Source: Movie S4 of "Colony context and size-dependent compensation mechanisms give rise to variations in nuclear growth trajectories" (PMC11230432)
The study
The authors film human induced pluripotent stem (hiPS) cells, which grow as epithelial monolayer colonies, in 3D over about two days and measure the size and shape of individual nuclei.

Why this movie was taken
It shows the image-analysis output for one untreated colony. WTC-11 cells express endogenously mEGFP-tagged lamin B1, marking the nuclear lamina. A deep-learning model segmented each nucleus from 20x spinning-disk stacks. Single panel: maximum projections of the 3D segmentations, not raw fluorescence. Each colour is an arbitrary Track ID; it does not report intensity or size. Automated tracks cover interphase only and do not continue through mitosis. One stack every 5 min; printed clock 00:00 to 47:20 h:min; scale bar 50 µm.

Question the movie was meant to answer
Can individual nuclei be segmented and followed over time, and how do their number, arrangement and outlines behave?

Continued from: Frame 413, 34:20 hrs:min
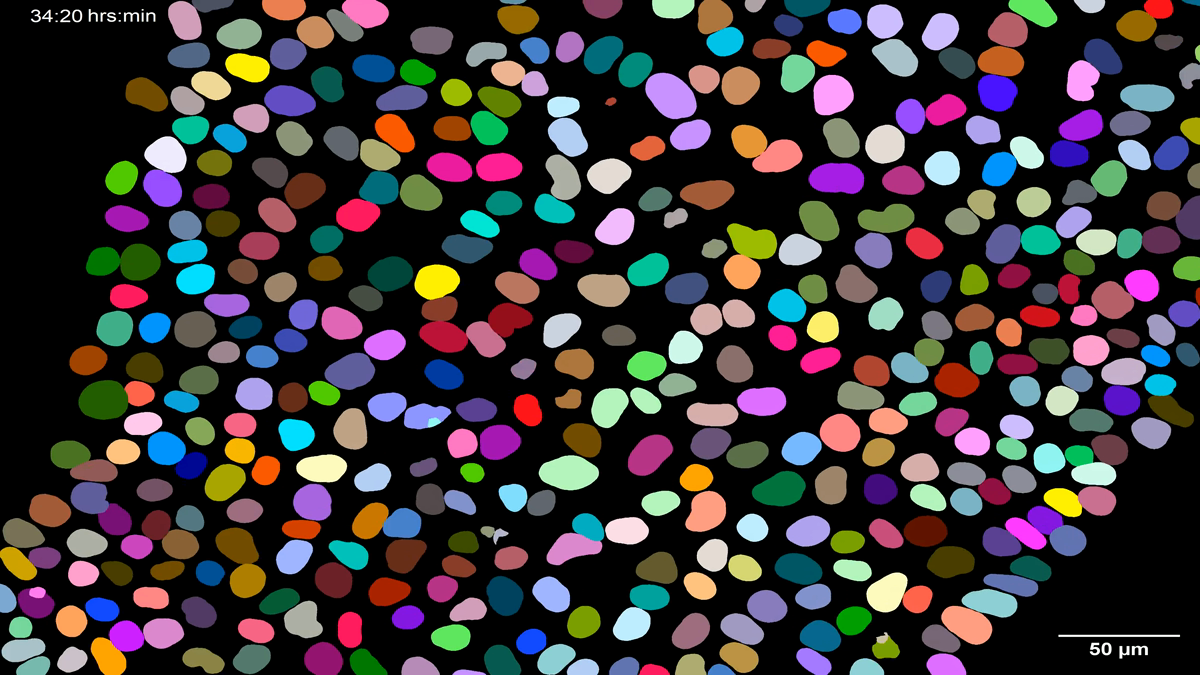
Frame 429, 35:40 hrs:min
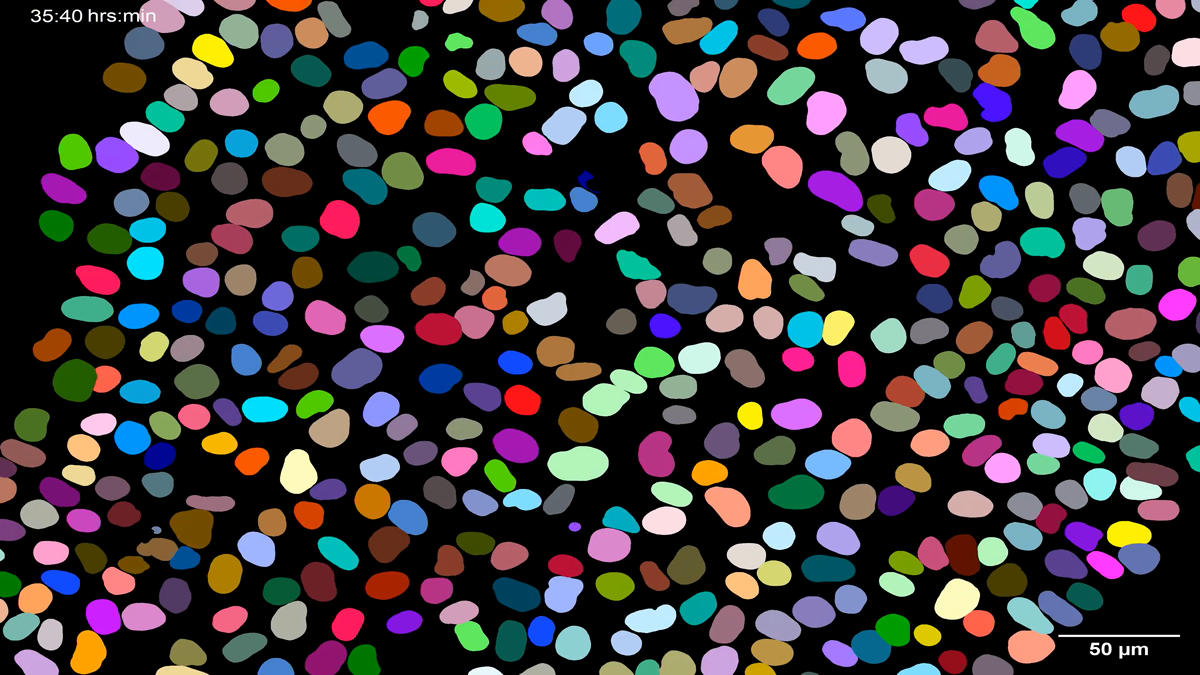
The epithelium is now pulling apart faster in opposite directions. Rim nuclei at the former notch advance about 20–30 µm in 80 min, and many on the upper opposite flank move 12–25 µm, while several central nuclei shift only 2–6 µm. Spreading at the notch is therefore quicker than an hour or two ago, at roughly 16 against 10 µm per hour, probably because crawling edge cells stretch the sheet between them. Cells also slide past one another there: one nucleus overtakes its neighbour to lie nearer the free edge.

Behind the edge, a large nucleus is smooth at 34:45, lobed at 35:00, untracked by 35:15 and replaced by 35:40 with two small nuclei about 20 µm apart, consistent with lamina breakdown and reassembly around daughters. Nearby, another nucleus disappears by 34:35, and two small nuclei flank its site at 35:00. The raw images show dispersed lamin around a dark centre between those times, so these are true sisters. They start about 23 µm apart and drift further, with another nucleus slipping between them by 35:40, so neighbours can intercalate soon after division. Ragged outlines in an upper interior gap may mark another mitosis.

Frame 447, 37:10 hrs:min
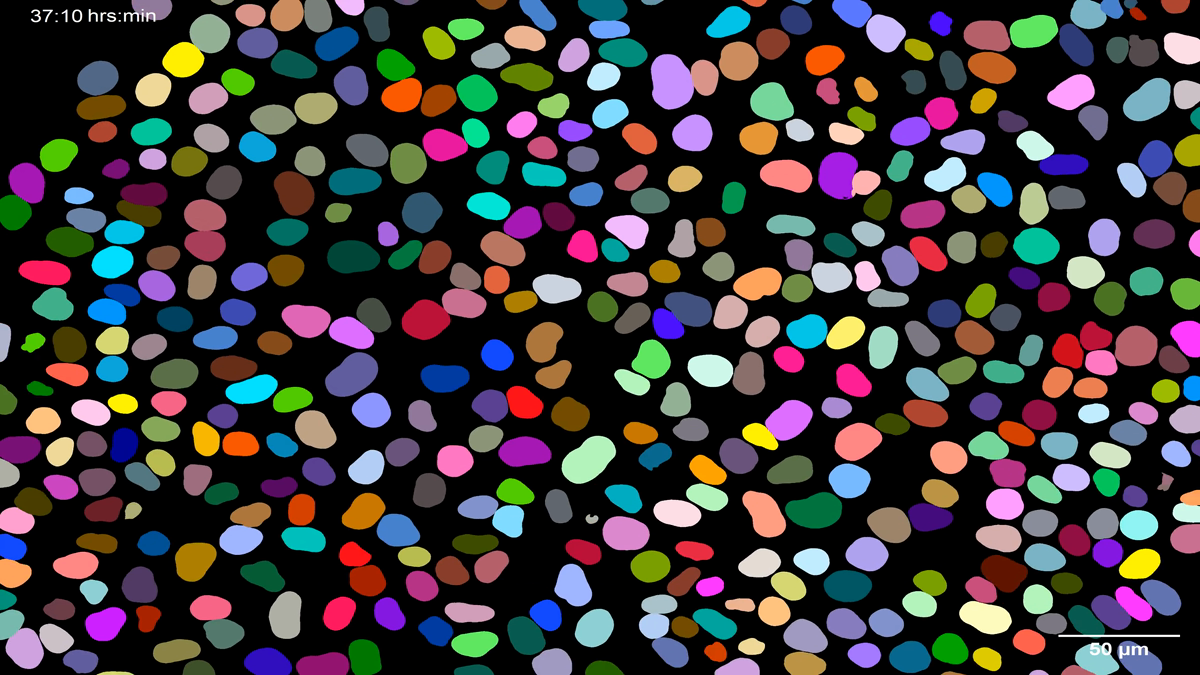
Divisions are now dense: the field enters a burst in which about 4–5% of nuclei divide per hour, against roughly 2.5% over the preceding half day. Three just behind the spreading rim show the same cycle of lamina breakdown and rebuilding. One large nucleus is intact at 36:25, shattered into fragments at 36:40 and untracked at 36:55; by 37:10 two small outlines lie about 24 µm apart at its site. Its outline was also briefly bitten at 35:55 but recovered, so one ragged frame alone does not establish mitotic entry. Another large nucleus, intact at 36:10, is gone by 36:25 and replaced at 36:55 by two irregular daughters, smoother by 37:10. A third breaks up at 35:55, with a probable pair reforming from 36:25. This timing suggests the lamina is too dispersed to segment for only about 15–30 min.

A ragged cluster nearby dwindles and vanishes without clear daughters. The raw images show condensed, lamin-bright scraps amid refractile debris there, unlike the diffuse haze of mitosis, so this cell has almost certainly died.

Spreading continues, somewhat slower: many rim nuclei advance about 13–24 µm in 90 min, while several central ones move 1–6 µm.

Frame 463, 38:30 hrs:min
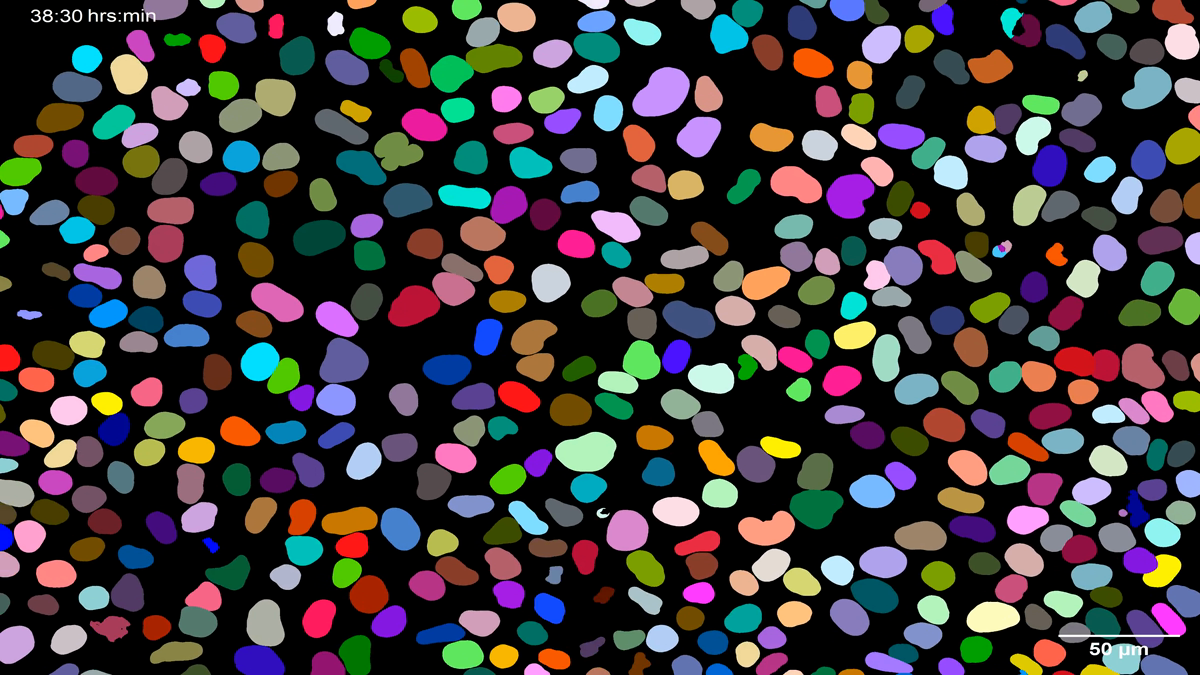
Spreading continues on the upper flank, with mitoses clustered just behind its edge. Many rim nuclei there move about 10–18 µm outward in 80 min, but one overtakes its neighbours by travelling roughly 28 µm, while some central nuclei shift only 2–3 µm. The sheet therefore keeps stretching and rearranging, probably pulled by crawling edge cells.

One large nucleus is gone by 37:25; two small nuclei flank its site at 37:50, about 24 µm apart. They persist and one visibly enlarges, consistent with envelope expansion after mitosis. Another is intact at 37:25, ragged at 37:35 and untracked at 37:50, with a probable daughter pair by 38:30. A third turns ragged at 38:05 and is still missing at 38:30, so it is probably mitotic, though death is possible.

Elsewhere, curved or indented interior nuclei are present at both ends of the interval without breaking up. Indentation alone is thus a weaker sign of mitotic entry than I suggested earlier; crowding can also bend nuclei.

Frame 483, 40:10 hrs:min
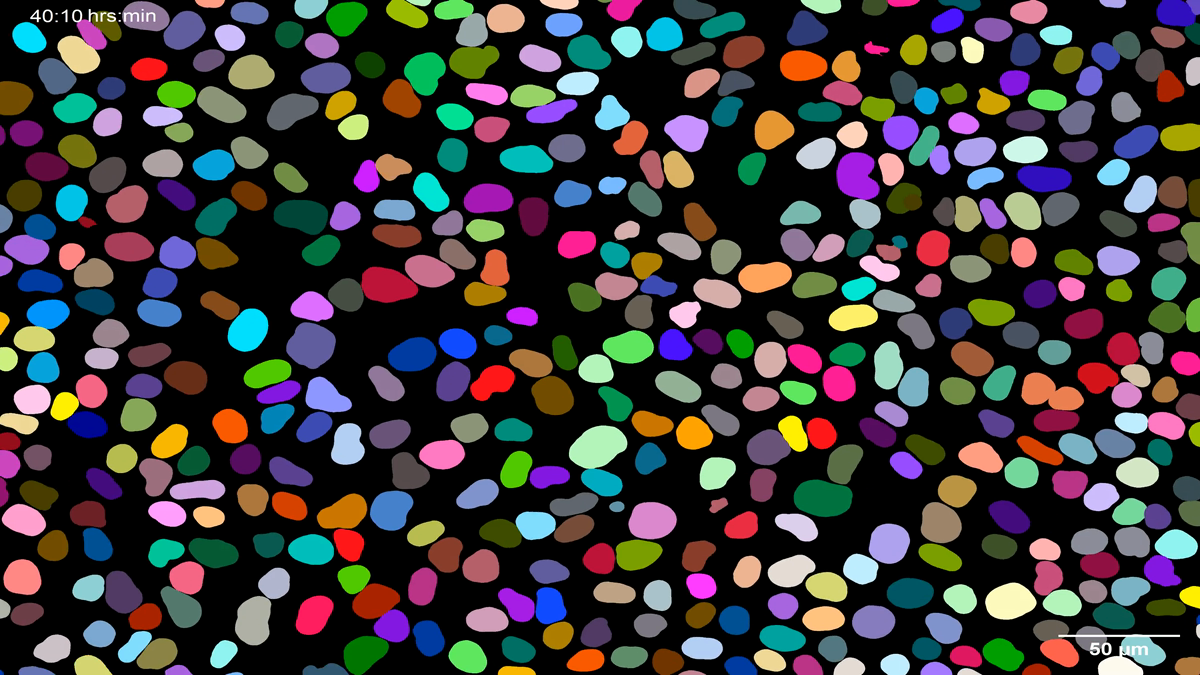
The upper rim has now almost carried the colony's last visible free edge out of view, and the sheet behind it is still being stretched. Rim nuclei there advance about 17–25 µm in 100 min, nuclei farther in about 12 µm, and central ones 2–5 µm. This graded movement fits crawling edge cells pulling followers through junctions.

Division continues behind this edge. One nucleus is intact at 39:20, absent at 39:35 and replaced by ragged fragments at 39:55; two small nuclei by 40:10 are probably its daughters. They already lie about 33 µm apart with a neighbour between them. That neighbour's nucleus becomes narrow and jagged at 39:35, then recovers, probably squeezed by the dividing cell. Another large nucleus, intact at 39:35, is gone by 39:55 and still missing, so it is probably mitotic.

A smaller nucleus follows a different course: it turns ragged at 39:20, dwindles and leaves only a speck by 40:10 without daughters. Paired images show its lamin condensing into bright fragments at 39:20–39:30 and refractile debris gathering around it by 39:45, so this is cell death rather than mitosis.

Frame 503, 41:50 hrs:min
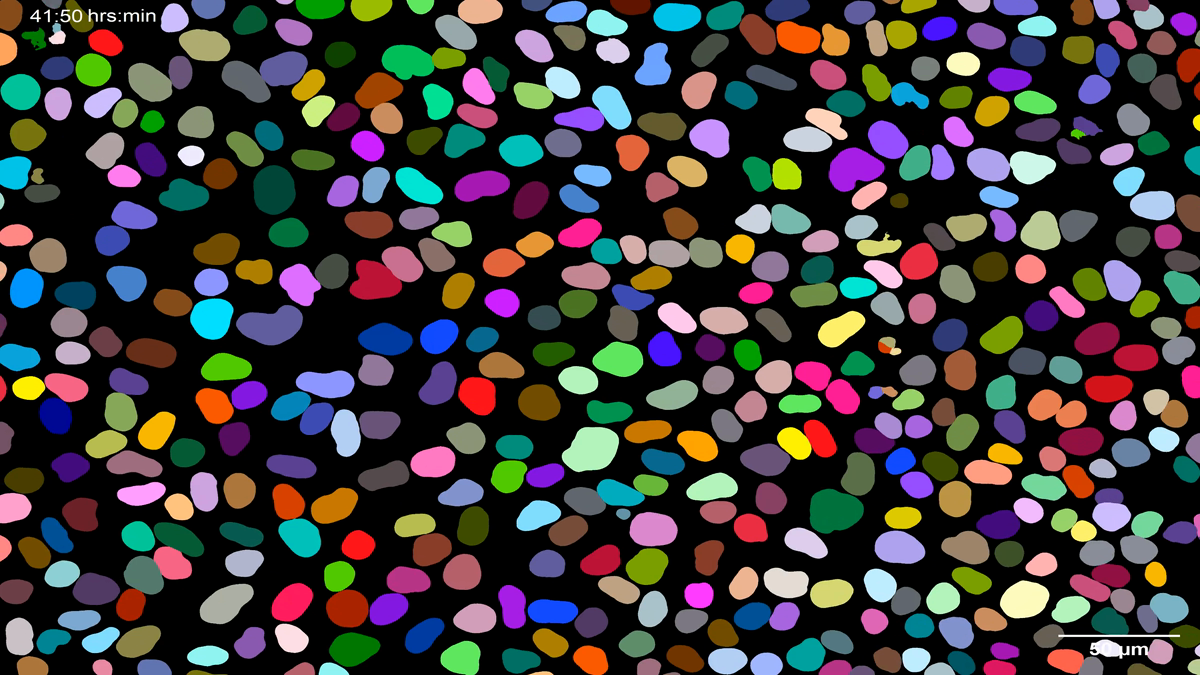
The sheet now fills the field and still flows outward, although its upper edge is out of view. Nuclei toward that flank move mostly about 18–26 µm in 100 min, those midway about 15 µm, and a central one only about 3 µm. One nucleus travels about 36 µm and overtakes its neighbours, so stretching still involves cell rearrangement, presumably driven by pull from beyond the field.

Behind that flank, three neighbouring cells enter mitosis within about 15 min. One nucleus, intact at 40:45, is shattered at 41:00 and untracked at 41:15; two narrow nuclei flank its site by 41:35 and separate further, to about 35 µm. Another is intact at 41:00, shattered at 41:15 and replaced by two small nuclei about 23 µm apart at 41:50, supporting the 15–30 min undetectable period. The third turns ragged at 41:15 and remains missing. This could be chance clustering.

A nearby ragged speck recurs without growing: it is the condensed, lamin-bright remnant of the cell that died after 39:20.

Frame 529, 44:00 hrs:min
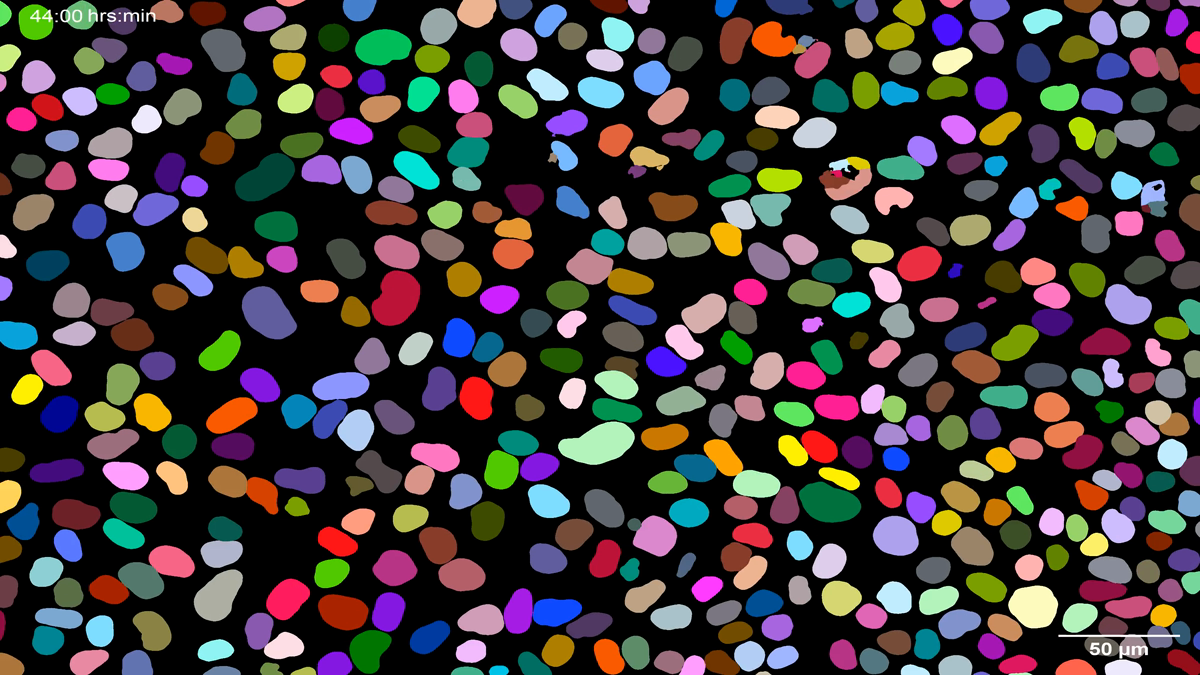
The sheet's outward flow is slowing, mitosis continues, and some cells are dying. Many nuclei toward the upper flank moved only about 5–16 µm in 130 min, with a few reaching 20 µm or more, against 18–26 µm in the previous 100 min; central nuclei barely shift. Crowding or weaker pull from beyond the field could explain this.

In one cell, a large nucleus is intact at 42:55, reduced to fragments at 43:15 and untracked at 43:40; two small nuclei lie about 17 µm apart at 44:00, consistent with lamina breakdown and reassembly around daughters. Another, curved at 42:55, shatters by 43:15 and yields a probable pair by 44:00. A third disappears by 42:10 and two daughters appear only by 42:55, one then enlarging, so the undetectable period can probably exceed 30 min.

One nucleus that is smooth at 42:05 fragments at 42:10 and leaves no daughters by 44:00. Its lamin collapses into bright clumps in the raw images, and bright-field debris spreads over the site by 42:30, so it died. A long, bent nucleus instead thickens and reorients without breaking up, again showing that bending need not precede mitosis.

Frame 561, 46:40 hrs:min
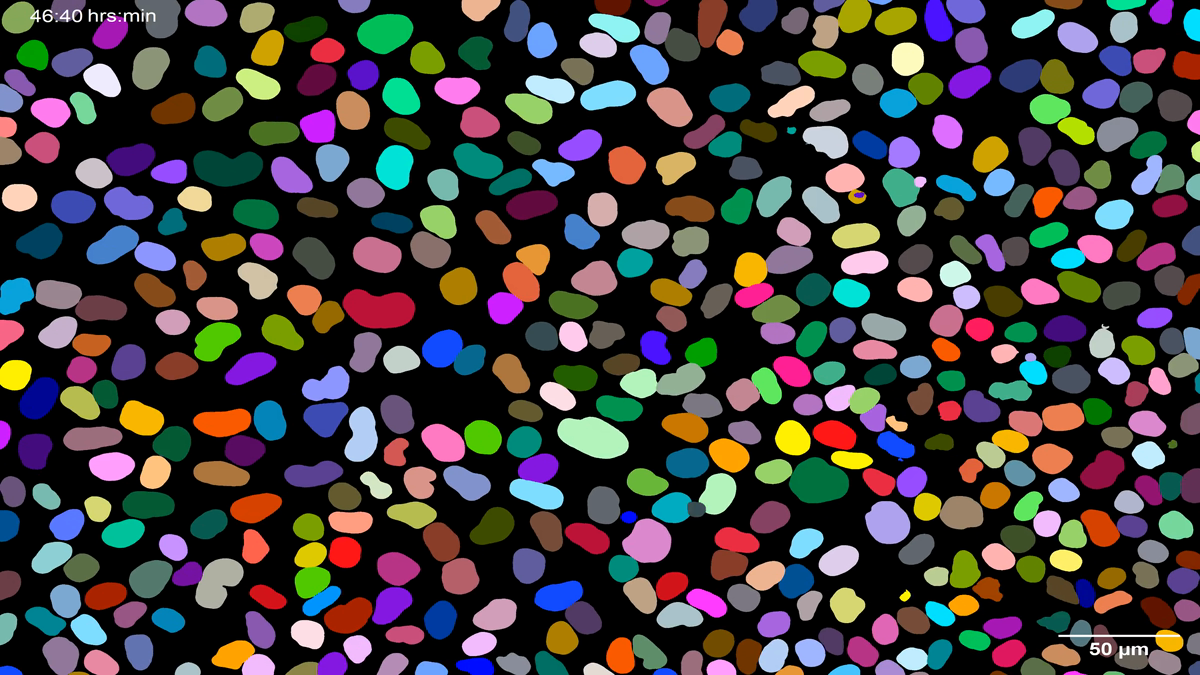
The sheet's flow is losing its common direction, and cell death now accompanies division. Over 160 min, some upper-left nuclei still travel about 15–30 µm outward, but a few in the upper middle slip about 10–17 µm back inward, and many central ones move only 2–8 µm. Crowding or uneven pull from cells beyond the field could redirect neighbours this way.

One nucleus, intact at 44:25, is two ragged pieces at 44:55, untracked at 45:20, and replaced at 45:45 by two small nuclei about 25 µm apart that persist. A close neighbour, intact at 45:20, is gone at 45:45 and leaves two small nuclei by 46:15, consistent with lamina breakdown and reassembly around daughters. Several tiny outlines at 44:00 become small, smooth nuclei by 44:25 and last to 46:40, probably as lamina returns to daughter envelopes.

Other ragged outlines mark deaths. One interior nucleus, smooth at 45:20, pinches at 45:40 and is scraps by 45:50 without daughters; raw images show its lamin condensing into a bright clump while debris accumulates. The ring-shaped outline at 46:15 and 46:40 likewise follows a condensed, lamin-bright body in a refractile dead cell.

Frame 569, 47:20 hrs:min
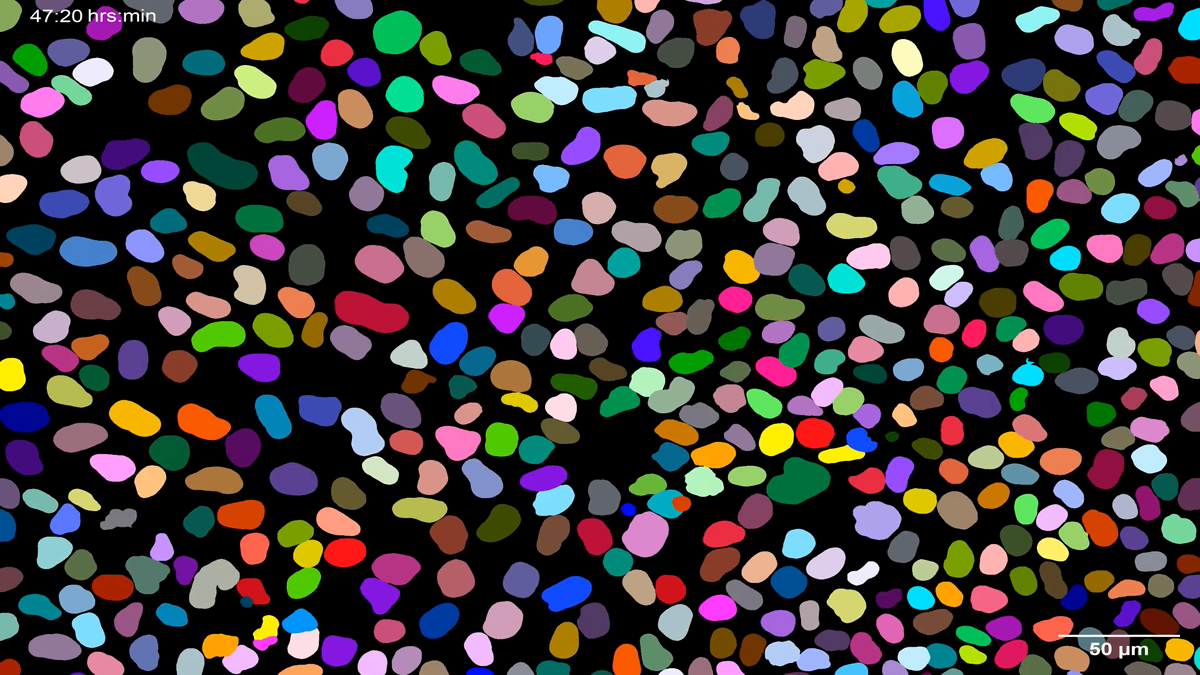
The sheet is still cycling as the record ends, with several cells caught in mitosis and little net flow: most nuclei I can follow move only about 1–7 µm in 40 min.

One very large interior nucleus, about 29 µm long, is intact at 46:45, a ragged scrap at 46:55 and absent from 47:00, leaving an empty site at 47:20. The raw images show its lamin dispersed as a diffuse haze, so it has entered mitosis. Two others, one of them notched at 46:40, also break up and remain missing; mitosis is likely, but no daughters have yet confirmed it. Between them, four small nuclei appear in a gap between 46:55 and 47:15, probably two daughter pairs from cells already mitotic at 46:40. Nearby, small lobed nuclei become smoother, consistent with envelope expansion.

The dead cell that gave the ring is now a compact speck. A different tiny body, round, about 6 µm across and faintly lamin-ringed, keeps its smooth outline close to interphase nuclei, so it may be a micronucleus. Nuclei toward the lower right are smaller, more closely packed and about 1 µm taller than those on the left, so crowding is uneven.

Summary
The colony works as a cohesive, unsynchronised proliferating epithelium: each nucleus enlarges in interphase, disassembles its lamina at mitosis and is replaced by two small daughters. From 00:00 to 12:00, tracked nuclei rose from about 110 to 195, while the island spread unevenly and then lengthened to about 355 µm toward one end. A second cell group entered by 14:00; paired bright-field images show contact by about 15:30, and the joined sheet was continuous by 23:50. Its concave margin then filled, and from about 28:30 both flanks moved apart while central nuclei stayed nearly still. Rim crawling transmitted through junctions probably drove this stretching; bright-field shows protrusions, but force was not measured. As the sheet spread it thinned: neighbour spacing grew from about 16 to 22 µm by 35:40, and median nuclear height fell from about 9 to 5 µm. Divisions surged around 36:00–40:00. After 41:50 flow slowed and lost common direction, some nuclei fragmented without daughters as cells died, and mitoses continued to 47:20. The lamina was usually undetectable for 15–30 min at division, occasionally longer.

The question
The movie answers it largely. About 250 nuclei could be followed from reassembly to breakdown, typically for 15 h; their median footprint rose quickly from about 65 to 120 µm² in the first 1.5 h, then slowly to about 220 µm². A few persisted longer: one conspicuously large nucleus, present at 34:20, 40:10 and 47:20, was followed for 25 h without dividing. Number clearly rises early (00:00–12:00), but later counts mix division with entry and exit from the field. Arrangement changes from an island (00:00) to a joined sheet (23:50) to a filled field (41:50, 47:20). Outlines are mostly smooth ovals early; elongated or bent ones become commoner after about 33:00, and ragged ones mark mitosis or death. Links between mothers and daughters are inferred, footprint is not volume, and the display is compressed in one direction, which exaggerates elongation. The companion height movie labels these same nuclei the Small colony.

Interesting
1. Nuclei flatten as the sheet spreads, and late in the movie more are elongated: after correcting for display compression, those over 1.6 times longer than wide rise from about 9% to over 25%. The paper's other segmented colony shows the same late change. Crowding, tissue stretch or altered lamina mechanics could cause it. I am sure of the change, unsure of its cause. Compare 3D shape with local density and strain, with and without myosin inhibition.

2. Ragged outlines have two meanings. Mitotic nuclei pass through a diffuse lamin haze and give two daughters; dying ones (42:10, 45:50) collapse into bright clumps with refractile debris. Some nuclei notch before mitosis (33:35–34:10), but late in the movie only about a quarter are indented 10 min before breakdown. Confidence is high for the two fates, moderate for notching. Image lamin B1 with chromatin and caspase reporters every minute, and inhibit dynein acutely.

3. Probable sister nuclei separate quickly, from about 23 to 28 µm in an hour, and in roughly 30% of pairs a neighbour lies between them by then (as at 35:40 and 40:10). Division may therefore help the epithelium rearrange. Confidence is moderate, because lineage is inferred. Use membrane and chromatin labels to follow sisters through cytokinesis, and test whether blocking division reduces neighbour exchange.

